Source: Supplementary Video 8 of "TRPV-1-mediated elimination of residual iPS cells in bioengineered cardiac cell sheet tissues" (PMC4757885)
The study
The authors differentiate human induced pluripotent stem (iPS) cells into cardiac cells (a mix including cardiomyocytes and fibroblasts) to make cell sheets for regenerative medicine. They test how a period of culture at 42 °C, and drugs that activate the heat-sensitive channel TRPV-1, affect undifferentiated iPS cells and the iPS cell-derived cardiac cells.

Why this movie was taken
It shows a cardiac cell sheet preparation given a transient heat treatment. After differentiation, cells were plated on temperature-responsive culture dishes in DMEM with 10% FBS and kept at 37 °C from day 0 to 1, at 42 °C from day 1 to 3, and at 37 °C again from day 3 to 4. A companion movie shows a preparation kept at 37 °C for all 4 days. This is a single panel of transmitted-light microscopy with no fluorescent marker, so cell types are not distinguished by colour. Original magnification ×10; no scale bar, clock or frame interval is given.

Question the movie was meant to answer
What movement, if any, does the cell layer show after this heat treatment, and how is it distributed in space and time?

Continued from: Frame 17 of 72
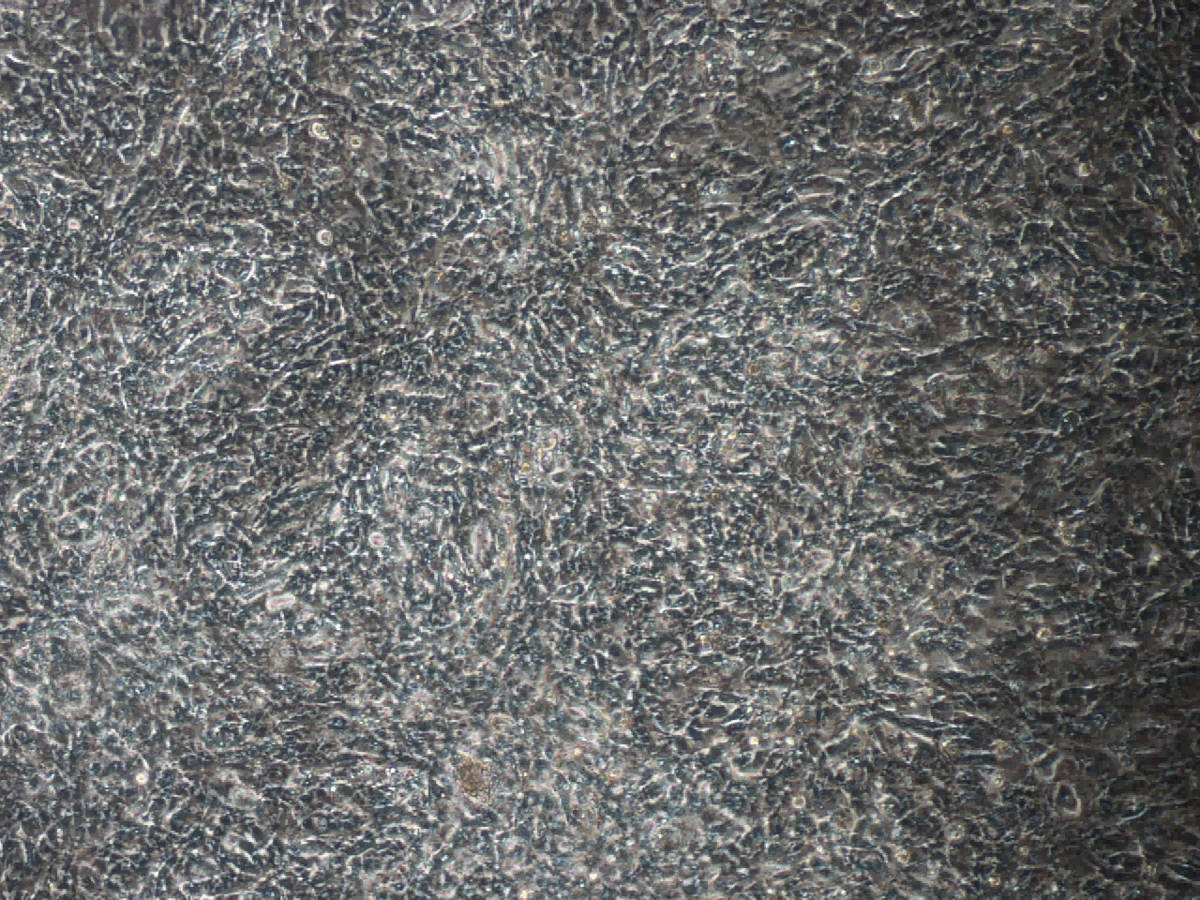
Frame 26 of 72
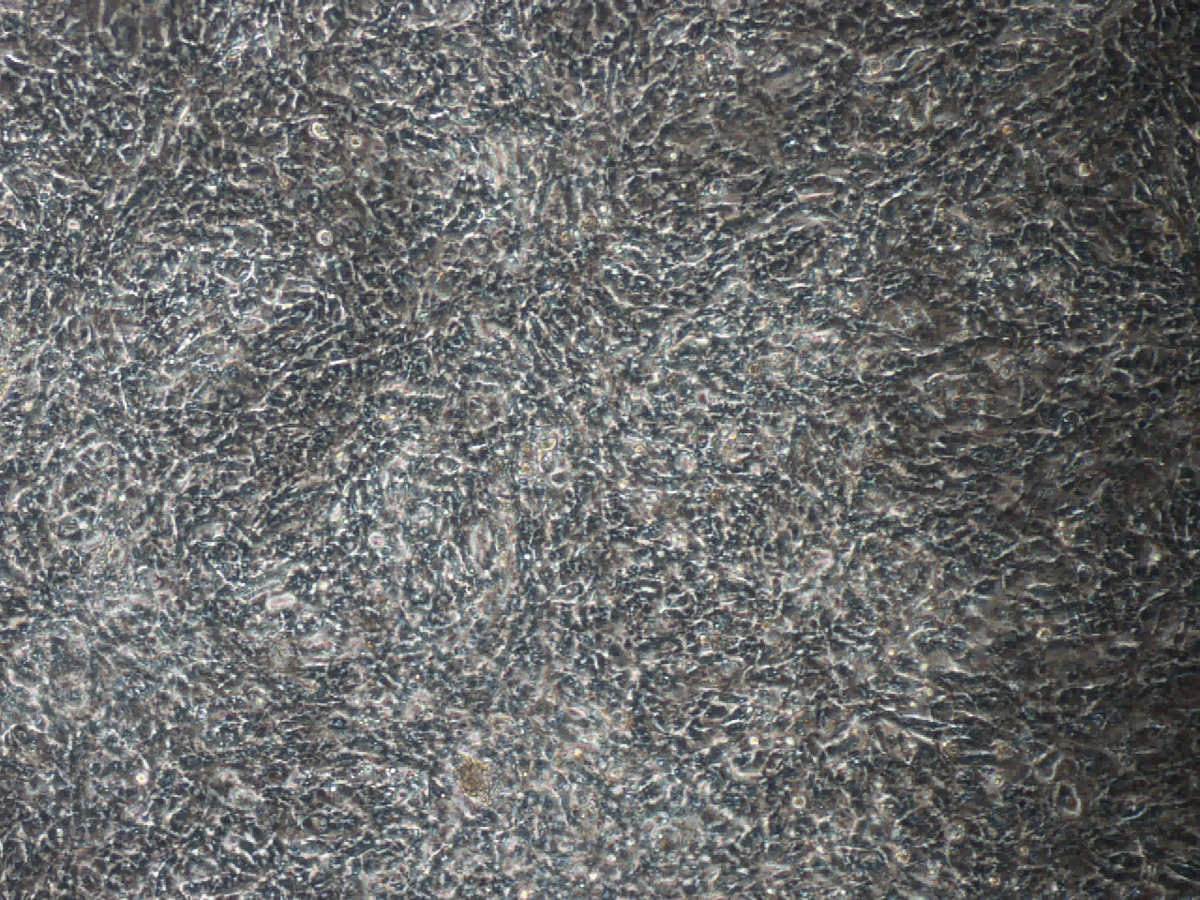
The cardiomyocytes complete their relaxation, rest, and begin a third contraction at frame 26. From about frame 18 to frame 25 the cells hold their resting positions; then the patch beside the lower rounded cell starts to draw in, together with the tissue facing the central stream, while the dimmer right side is only just starting to move.

This is the same early region as at frame 15, so its lead is reproducible. It may lie near the pacemaking cells, or on the side from which excitation enters the field; a group that simply develops force faster could also lead. The quiet phase lasts much longer than the contraction, as expected when slow pacemaker depolarisation sets the interval, and no scattered twitches occur during it. That absence argues against many independently beating islands in this field.

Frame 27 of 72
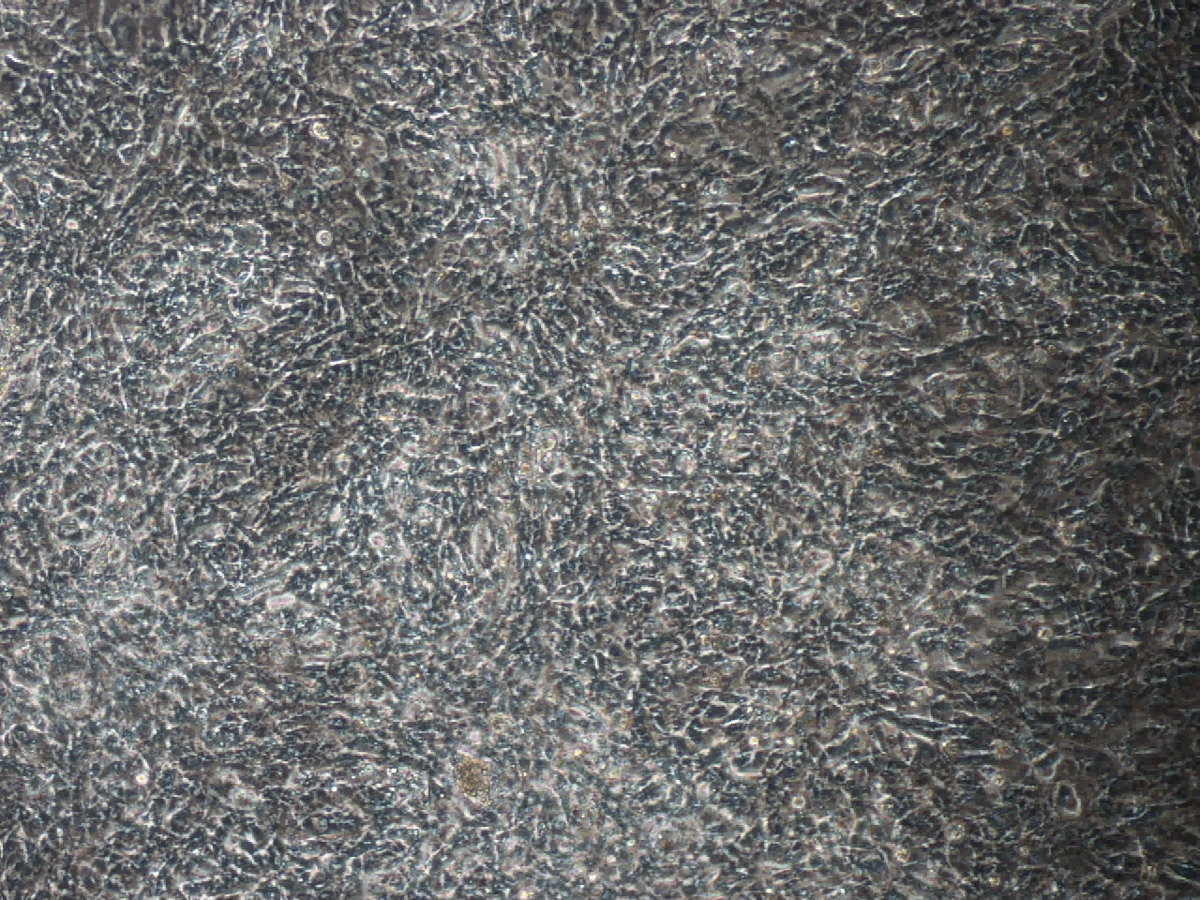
The third contraction spreads through the field. The left patch is pulled fully toward its centre, the central stream and the tissue beyond it converge on the small rounded cell, and the group on the dimmer side draws together, all as in the two earlier beats. The pale elongated body and the small rounded cell barely shift, but the tissue around them does: the small rounded cell sits where opposing pulls meet and largely cancel.

Three contractions are now separated by twelve and eleven frames, so the rhythm is regular. A steady interval with an unchanged pattern fits one dominant pacemaking region driving coupled cardiomyocytes. The pull is confined to short distances because each group shortens against adhesions and against neighbours contracting at the same time.

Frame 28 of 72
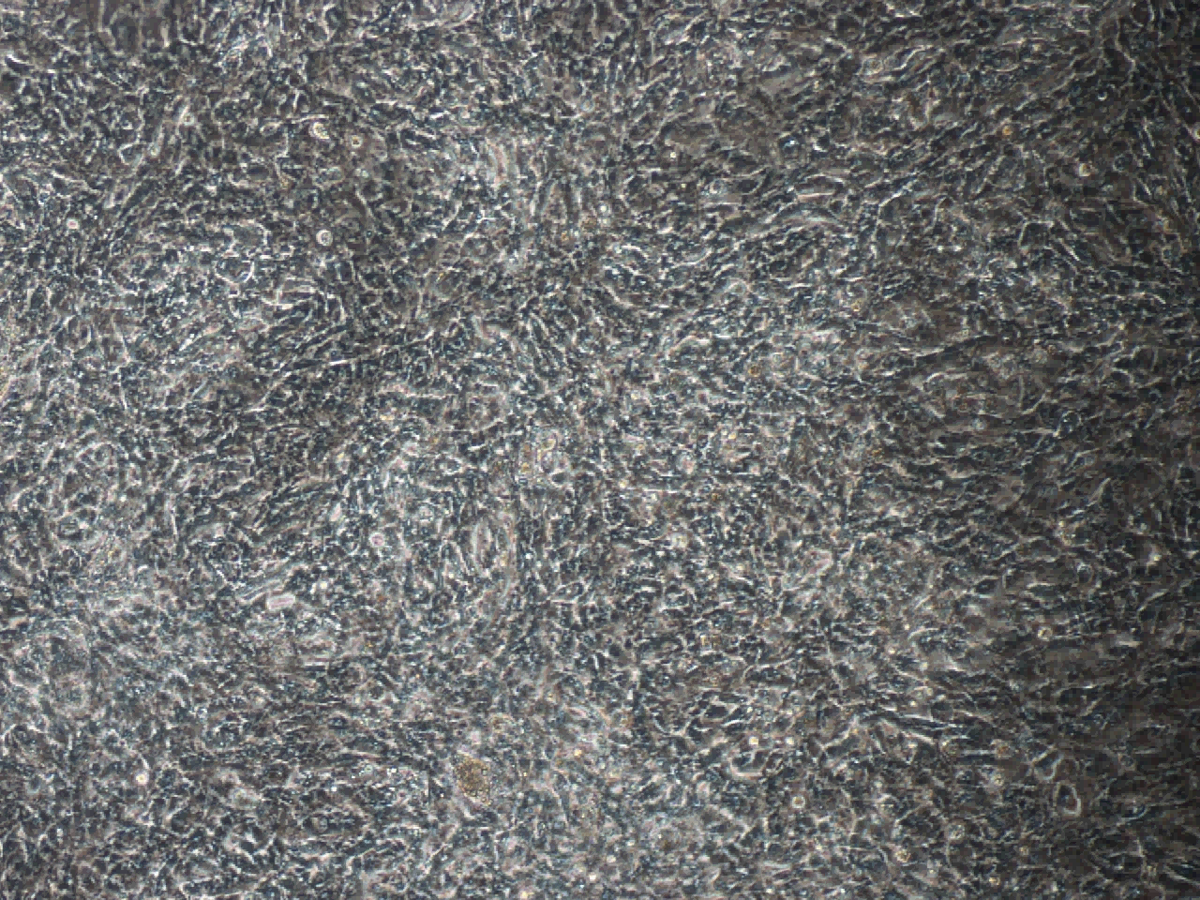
The cardiomyocytes remain contracted for a second frame, with relaxation already under way on the left. The left of the sheet has given back about two-fifths of its displacement, the centre about a sixth and the dimmer side slightly less. The central stream and facing tissue are therefore still pulled together while the patch beside the lower rounded cell is sliding back.

The cells that began first are also the first to let go, as in the first beat. A travelling activation would produce this, each group running through a similar contraction at a slightly later time. Local differences in calcium handling could contribute, but they would need to speed both the start and the end on the same side.

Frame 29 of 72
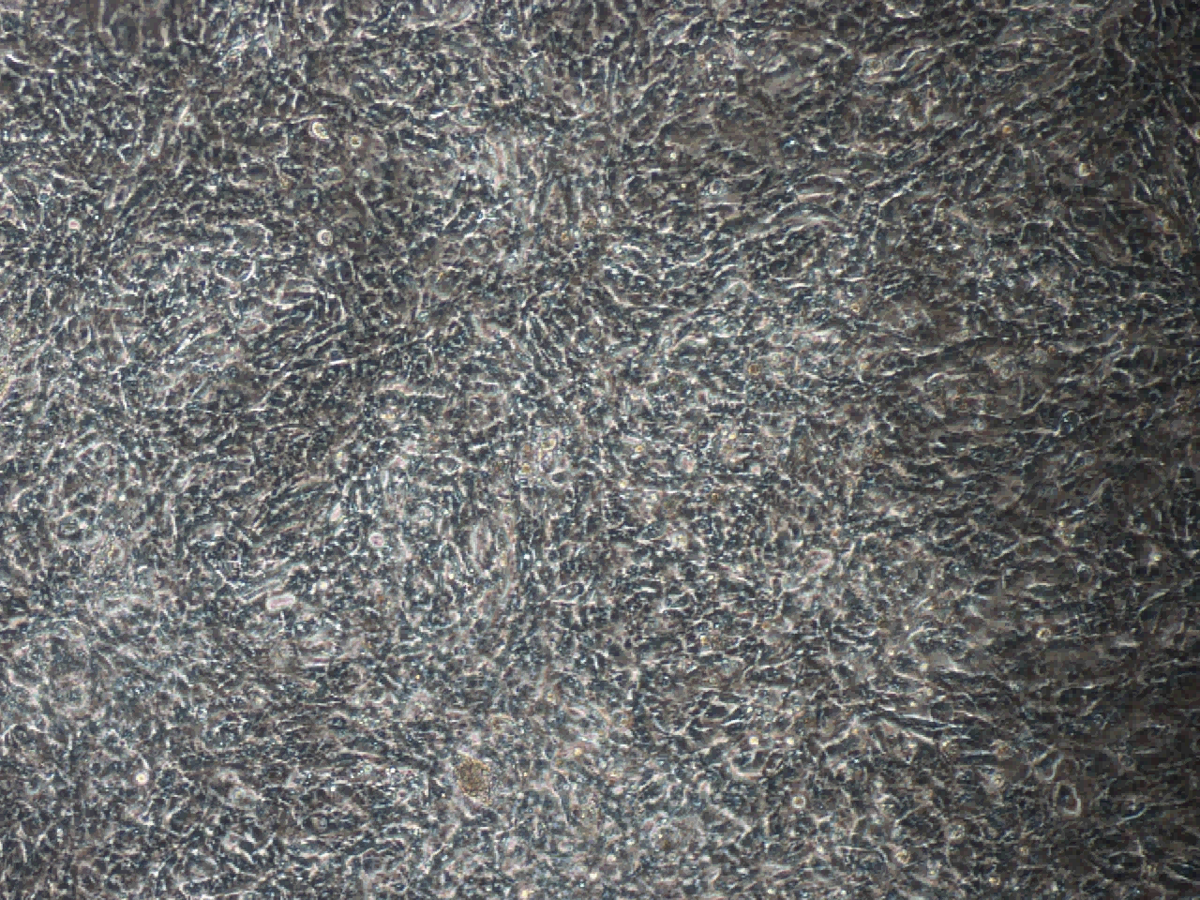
The cardiomyocytes finish relaxing in this step and the sheet is at rest. The cells of the left patch, the central stream and the group on the dimmer side are all back in place, with about one fiftieth of the contracted displacement remaining.

The third beat therefore ends as completely as the first two. No group stays shortened, so tension is not building up from beat to beat, and no group has slipped outward, so the contacts that carry the load are holding. Such full recovery makes a lasting heat-induced contracture unlikely in this field, although it says nothing about whether the beats are weaker or slower than they would have been without heat.

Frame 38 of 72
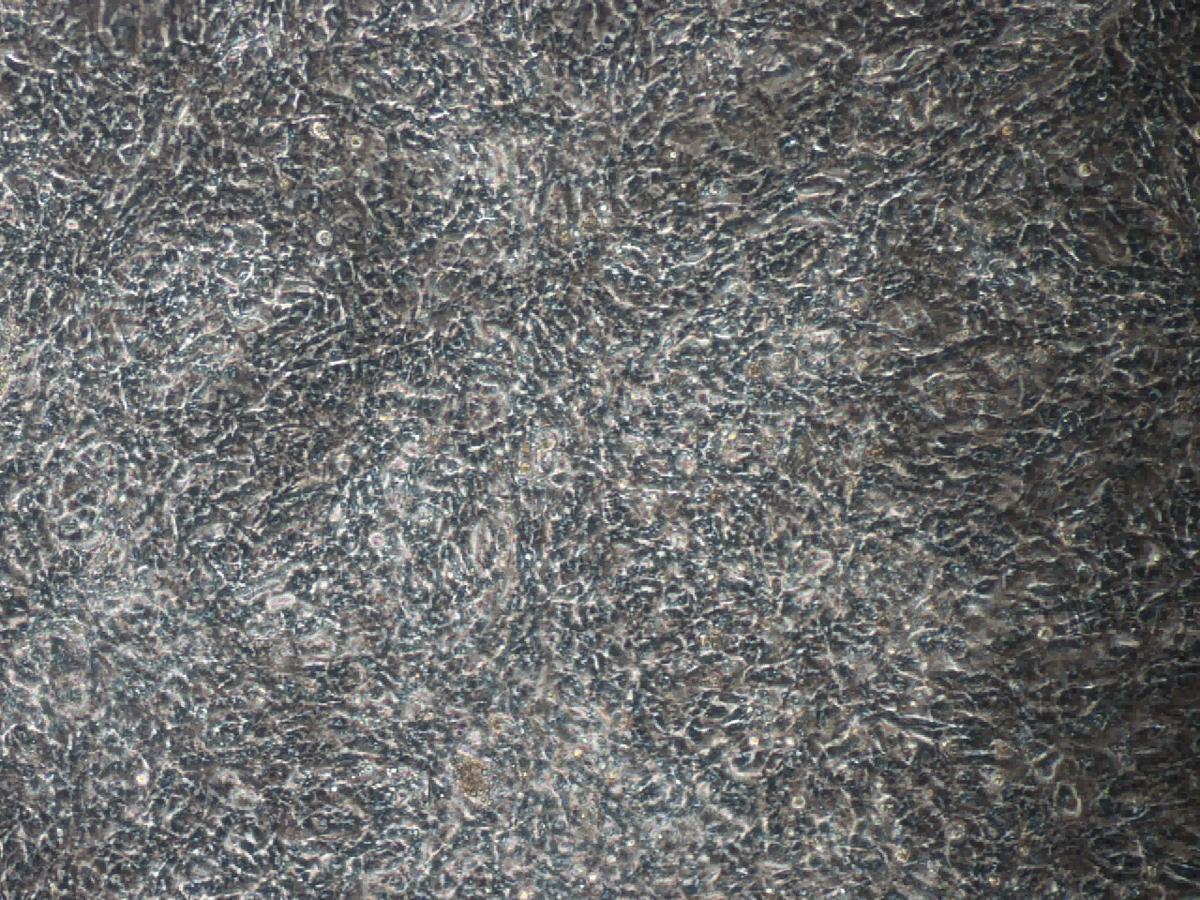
After a long rest the cardiomyocytes contract a fourth time, between frames 37 and 38. The cells are still through frame 37; the slight redrawing of borders at frame 31 moves nothing and is an image refresh. At frame 38 the patch beside the lower rounded cell, the central stream with its facing tissue, and the group on the dimmer side are all pulled in at once, in the same directions as before.

The interval since the last contraction is again eleven frames, so pacemaking is steady. This time no early stage on the left was caught, as expected if spread across the field takes less than one frame and the frames fall at different phases of each beat. The same tissue shortening by a similar amount points to a stable contractile population, not a fading response.

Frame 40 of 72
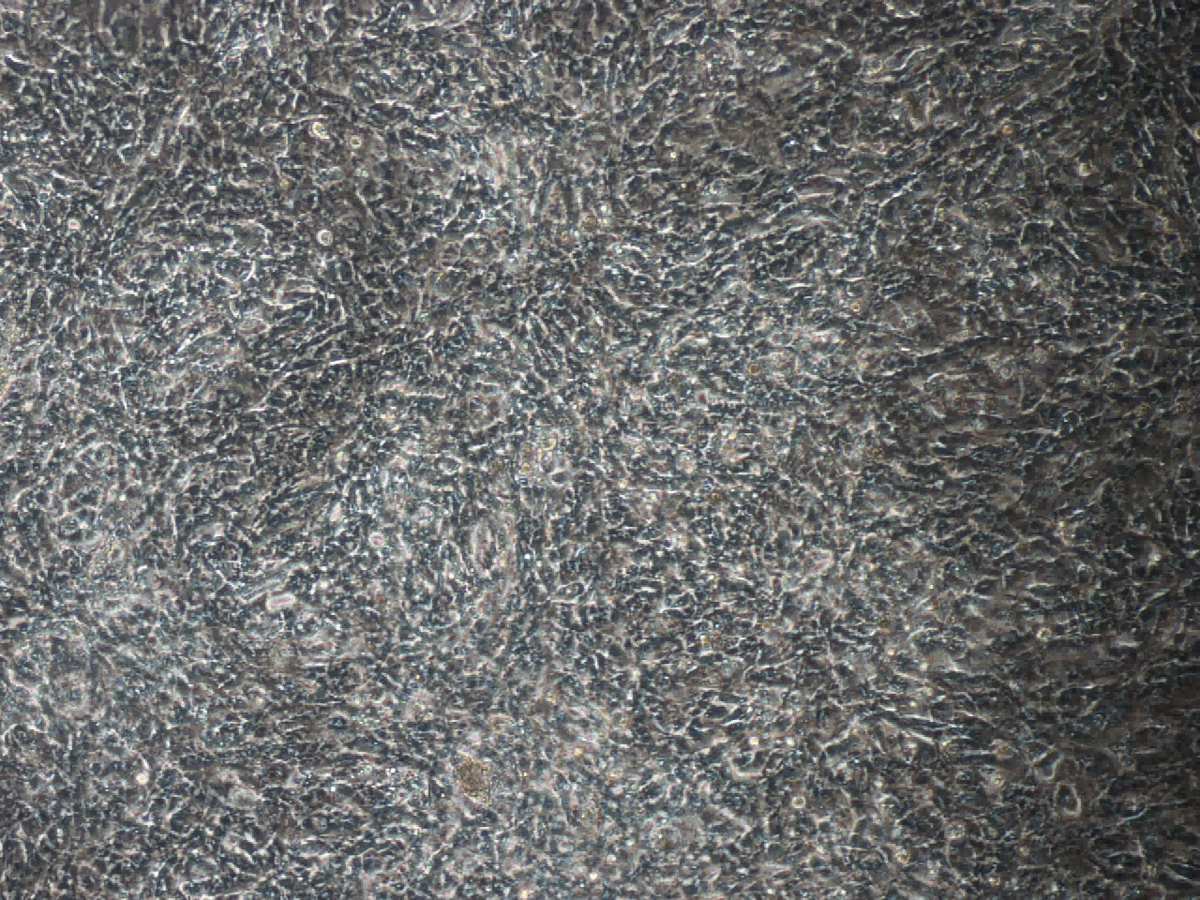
The cardiomyocytes hold their contraction through frame 39 and relax by frame 40. At frame 39 the left patch, the central stream and the group on the dimmer side remain fully drawn in, slightly more so than a frame earlier. One step later the cells have slid back together, with about a sixth of the displacement left.

The sustained shortening in frame 39, followed by rapid release, is the normal shape of a cardiac contraction: force stays up while calcium is high and falls as it is cleared. The neighbours do slide back this time as in earlier beats, so the sharpening of cell borders at frame 40 accompanies real relaxation. Left and right retain similar amounts, which leaves any difference in timing below what these frames resolve.

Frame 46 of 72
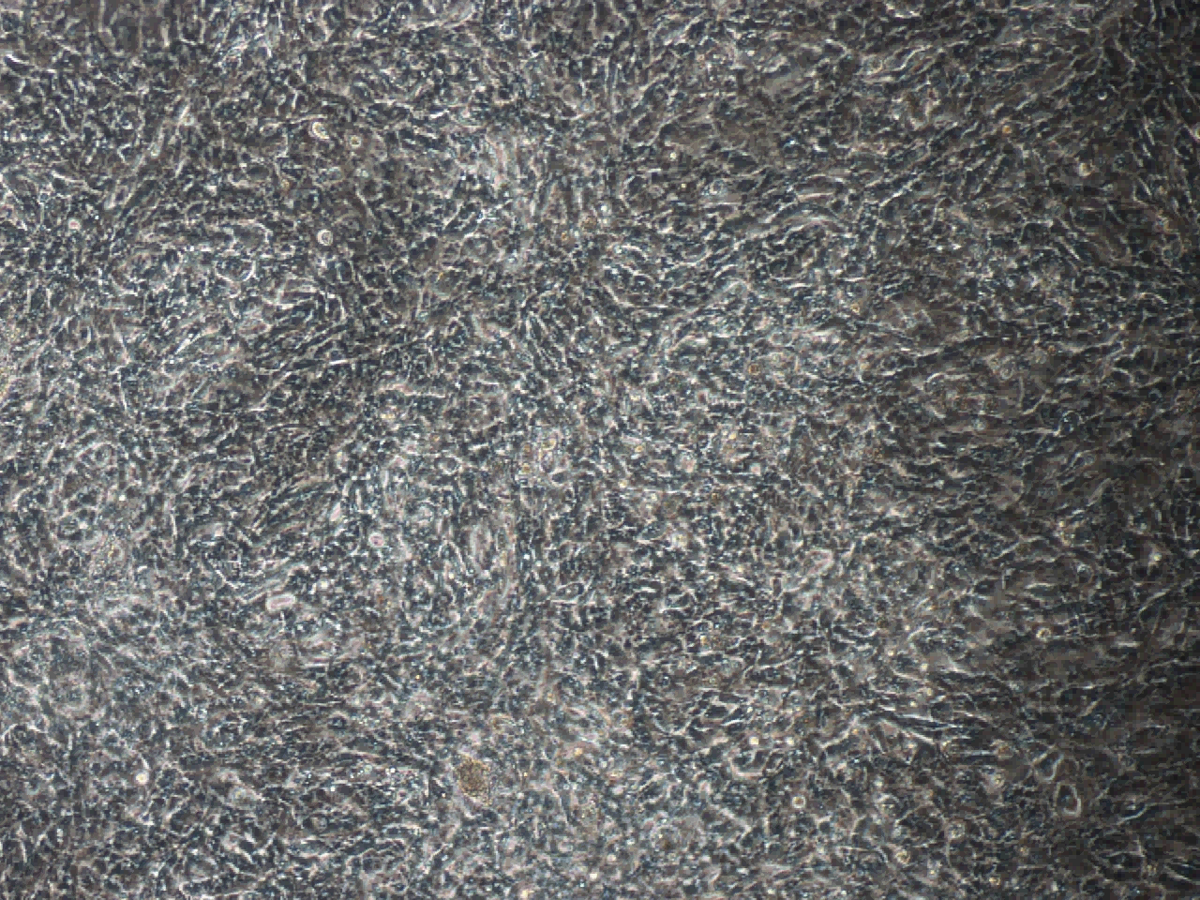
The cardiomyocytes complete their relaxation and then rest. By about frame 42 the last of the inward pull has gone, and through frame 46 the arched cells of the central stream, the fan of slender processes and the refractile cluster stay at their resting positions. Fine borders are redrawn at frame 46 without any cell moving, which is an image refresh and not a twitch.

This is the quiet phase between beats, when cardiomyocyte sarcomeres are relaxed and pacemaking cells are probably depolarising toward the next threshold. That no group moves alone during it, in the centre or elsewhere, supports a field whose cardiomyocytes are activated together and then become inactive together. The resting spacing matches that before the last beat, so adhesions have carried four contractions without creep that can be measured here.

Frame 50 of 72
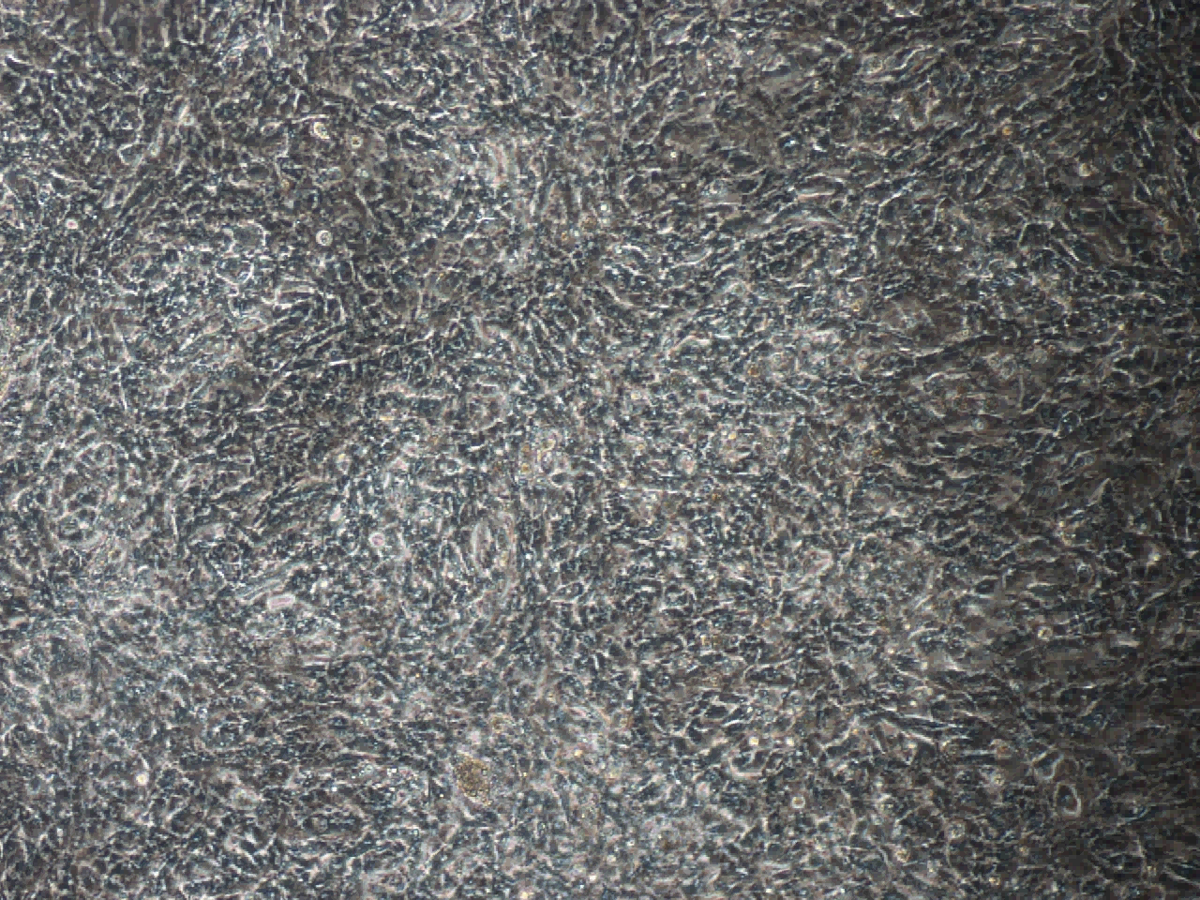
The cardiomyocytes contract a fifth time: rest lasts through frame 48, the left starts to move at frame 49, and the whole field is contracted at frame 50. At frame 49 the patch beside the lower rounded cell has made about a quarter of its excursion while the dimmer right side has hardly begun. One frame later the central stream and the tissue facing it have closed on the small rounded cell, and the right-hand group has drawn in.

For the third time the left is seen to lead, which strengthens the case that activation enters or arises on that side and spreads through coupled cells. The unequal movements of individual cells are the contraction itself: cells at the edges of a shortening group are carried farthest, while those at its centre, or between opposing groups, stay put. The interval from the fourth contraction is twelve frames.

